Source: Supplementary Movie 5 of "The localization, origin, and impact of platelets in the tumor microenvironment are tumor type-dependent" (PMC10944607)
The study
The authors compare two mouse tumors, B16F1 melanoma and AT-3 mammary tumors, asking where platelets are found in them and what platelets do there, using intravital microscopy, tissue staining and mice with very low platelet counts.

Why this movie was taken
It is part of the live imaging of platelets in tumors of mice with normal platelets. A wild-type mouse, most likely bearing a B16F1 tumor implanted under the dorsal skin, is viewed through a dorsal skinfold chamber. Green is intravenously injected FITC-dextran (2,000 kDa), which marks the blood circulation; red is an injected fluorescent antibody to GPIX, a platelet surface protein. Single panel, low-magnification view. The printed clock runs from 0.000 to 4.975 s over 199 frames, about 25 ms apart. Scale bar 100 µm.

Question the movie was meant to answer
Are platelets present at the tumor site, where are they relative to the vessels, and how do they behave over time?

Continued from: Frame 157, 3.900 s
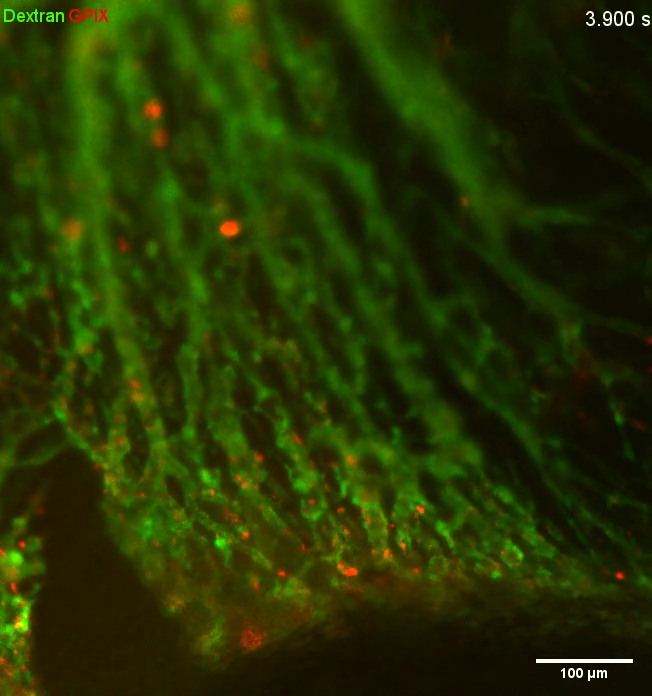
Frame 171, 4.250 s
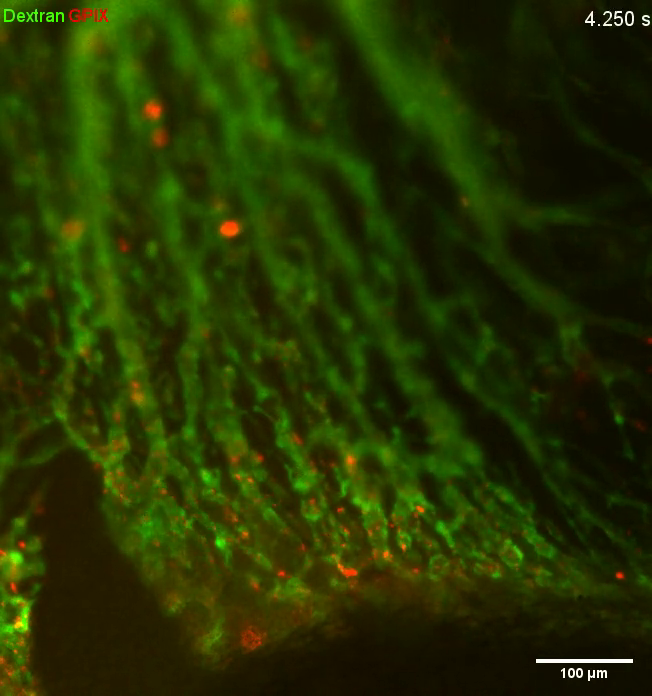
A packet of platelets reaches the held focus on the arched vessel and makes it bright again. The focus is weak at 3.900 s; platelet signal appears about 15 µm upstream at 4.15–4.20 s, merges with it and makes it its brightest so far by 4.250 s. Platelets in the same vessel were moving at about 0.1 mm/s throughout, which matches this approach. The gain therefore reflects platelets overlapping a lodged one, and one interval cannot tell whether any of them stay.

In a neighbouring narrow vessel, platelets drift the same way at about 0.05 mm/s and add signal beside a held focus near 4.250 s. Along the looped vessel by the dark notch, grainy signal moves up the arms toward the trunk.

The border cluster's arm extends until about 4.075 s, shortens by 4.100 s and lengthens slightly by 4.250 s, over the same base, as specks continue along the vessel beyond it. The paired foci and oval focus have held for 4.25 s without visible growth, and dextran still fills the surrounding vessels.

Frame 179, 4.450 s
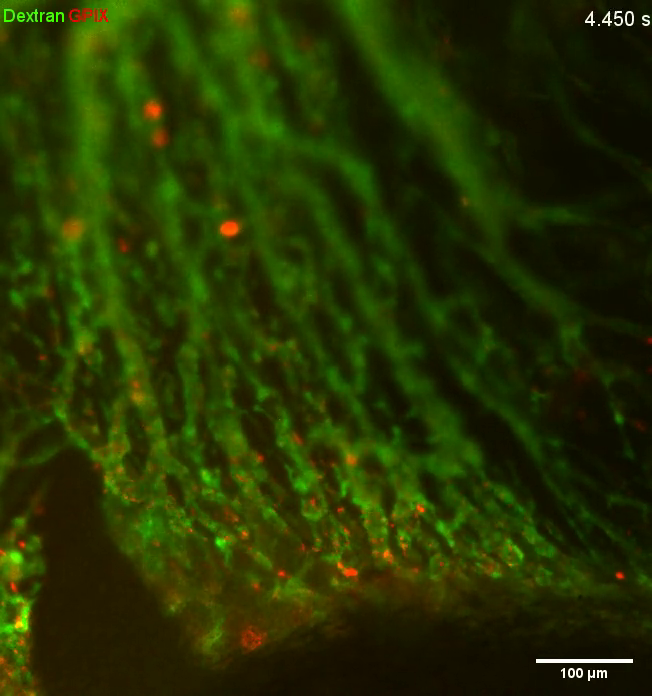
The packet passes the held focus on the arched vessel and leaves it behind at its earlier brightness. The focus is still bright at 4.300 s and dims over roughly the next 0.1 s, while platelet signal appears just downstream of it and has moved some 15 µm beyond by about 4.40 s. Arrival upstream, overlap and exit downstream in order are direct evidence that platelets are carried past a lodged one here, at about 0.15 mm/s, without lasting recruitment. A held body turning or shifting in depth would not produce that sequence.

In the neighbouring narrow vessel the signal added beside the held focus falls by about 4.40 s, consistent with the same kind of passage at lower speed.

At the dark border, the cluster's arm is brightest near 4.325 s and slightly weaker from 4.350 s, over the same base. The paired foci and the oval focus have now held for 4.45 s without visible growth. Dextran fills the same vessels and its grains keep moving, so platelet traffic continues with no evident new occlusion.

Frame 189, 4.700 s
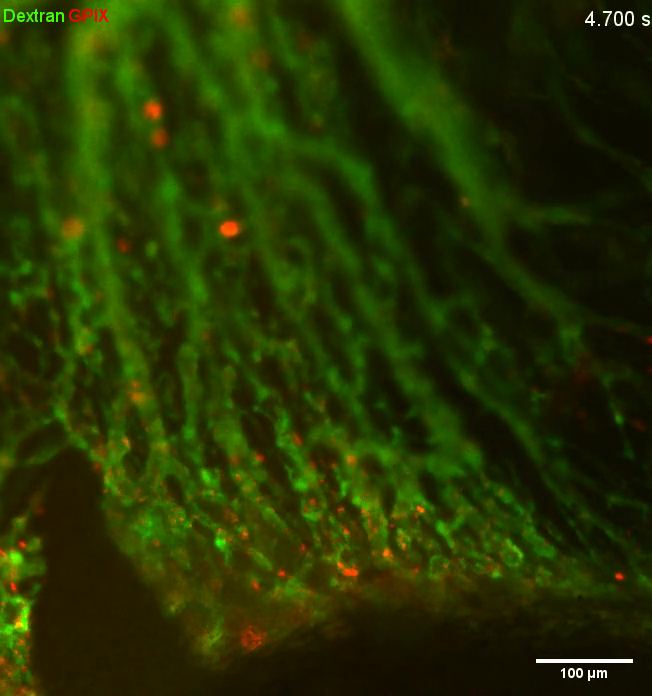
Platelets in this tumor bed are still split between held and flowing, and a vessel-edge site visited before receives another brief caller. A small platelet-labelled speck sits beside a dextran-bright segment in the fine network at 4.600–4.625 s; it is not distinct at 4.575 s and has largely gone by 4.650 s. Similar visits reached the same spot near 1.80 and 3.90 s, so platelets seem to follow a repeated course past it, none staying longer than a few frames. A stay that short fits a platelet carried through better than adhesion.

The focus on the arched vessel brightens modestly around 4.525 s and dims again by 4.625 s without moving, so it continues to fluctuate rather than accumulate label. In the looped vessel by the dark notch, small groups still climb the arm toward the trunk at about 0.2 mm/s.

The border cluster's arm brightens and lengthens until about 4.600 s and is short again by 4.625 s over its fixed base, with no net growth. The paired foci and oval focus have now held for 4.7 s, and dextran still fills the same vessels.

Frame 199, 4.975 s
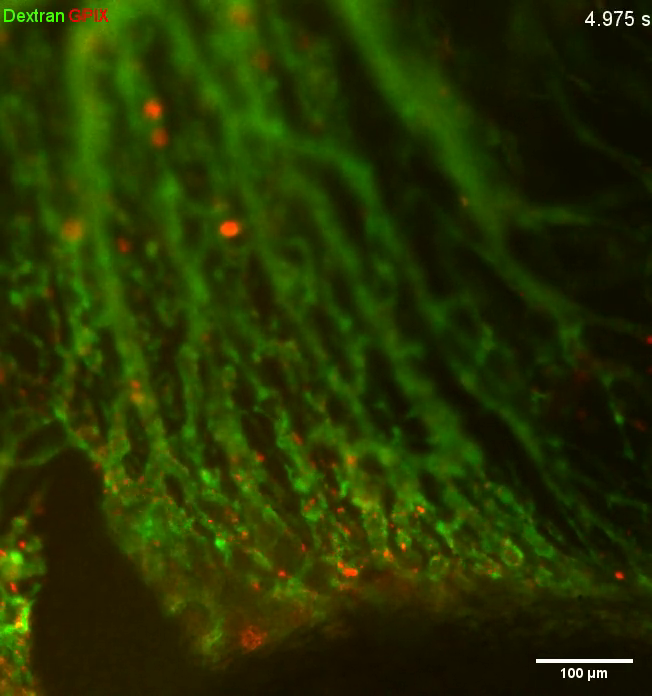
The tumor bed ends as it began, with blood carrying platelets past a held set of platelet-labelled structures. The paired foci and the oval focus have kept their sites for all 4.975 s without visible growth; their net drift is under about half a micrometre, or 0.1 µm/s, against 50–500 µm/s for platelets in the vessels around them. That fits firm adhesion, trapping or label inside phagocytes, and five seconds cannot show whether thrombi form.

In the looped vessel by the notch, another small group of platelets moves up an arm at about 0.25 mm/s, away from the border, as in earlier passages. At the dark border the cluster's arm stays short, brightening briefly near 4.875 s over the same base, so its repeated filling never becomes net growth.

Platelets are therefore present at this site, most visibly along the fine network near the border. Most are within perfused vessels, recognized because they move with the dextran pattern; the held ones cannot be placed so firmly. Dextran still fills those vessels and keeps moving, with no evident new occlusion.

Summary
This tumor bed, probably B16F1 melanoma, is actively perfused, and its platelets fall into a flowing and a held group. Blood in the fine network beside the dextran-poor border moves mostly away from that border and into the wide trunks: about 0.05 mm/s in the narrowest vessels, 0.1–0.3 mm/s in wider network vessels and the loop, and about 0.5 mm/s in the trunks. At least one straight vessel carries blood toward the border, at about 0.4 mm/s. Platelet and dextran patterns move together.

The held set, including the paired foci and oval focus in the upper bed, kept its sites from 0.000 to 4.975 s, with net drift under about 0.1 µm/s and no visible growth. Flowing platelets came in packets. A body 10–15 µm across crossed one arm of a looped vessel from 0.925 to 1.050 s at about 0.3 mm/s. A platelet-rich packet entered the loop's bend at about 2.85 s and had largely cleared it by 3.25 s, with dextran filling unchanged. At the border, a cluster kept its base while its curved arm repeatedly filled with platelets that moved on, most strongly from 3.25 to 3.70 s. On the arched vessel, a packet reached a held focus at about 4.20 s and had passed it by 4.40 s. No new occlusion was evident.

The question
The movie answers this well for flow and partly for adhesion. Platelets are present in every frame, most visibly along the fine network near the border. Many are inside perfused vessels, since they travel with the dextran pattern; they move in consistent directions and most pass without stopping. Fast platelets in the blurred trunks are undercounted, so this is not proof of enrichment.

Compare 0.950, 1.000 and 1.050 s for transit, and 0.000, 2.750 and 4.975 s for the held set. A single low-magnification view cannot place the held foci inside the lumen, on the wall or outside it. Five seconds cannot show thrombus formation, and one mouse offers no comparison with the other tumor or with platelet depletion.

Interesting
First, the paired and oval foci are roughly 13–19 µm across, far larger than one platelet. They could be aggregates, or phagocytes that took up platelets or antibody; blur may enlarge them. I am confident they are held, but not what they are. Confocal stacks with a second platelet marker, a macrophage marker and an isotype-control antibody would help.

Second, held foci brighten and dim because platelets pass them. In the narrow vessel (2.45–2.75 s), on the arched vessel (4.20–4.40 s) and at the border cluster's arm (0.35–0.55 s), moving signal overlaps a fixed site and then leaves or weakens. Brightness alone would have suggested recruitment and loss. Confidence is high that signal passes, lower that none of it stays. Minutes of recording with sparse labelling would show whether occasional platelets join.

Third, flow at the border is about ten times slower than in the trunks, and that is where small held foci are commonest. Slow flow could give platelets more time to meet the wall, or lodged platelets could slow the flow; better optical access there may also exaggerate the pattern. Confidence is low on cause. Measuring speed vessel by vessel before and after platelet depletion would separate the first two.

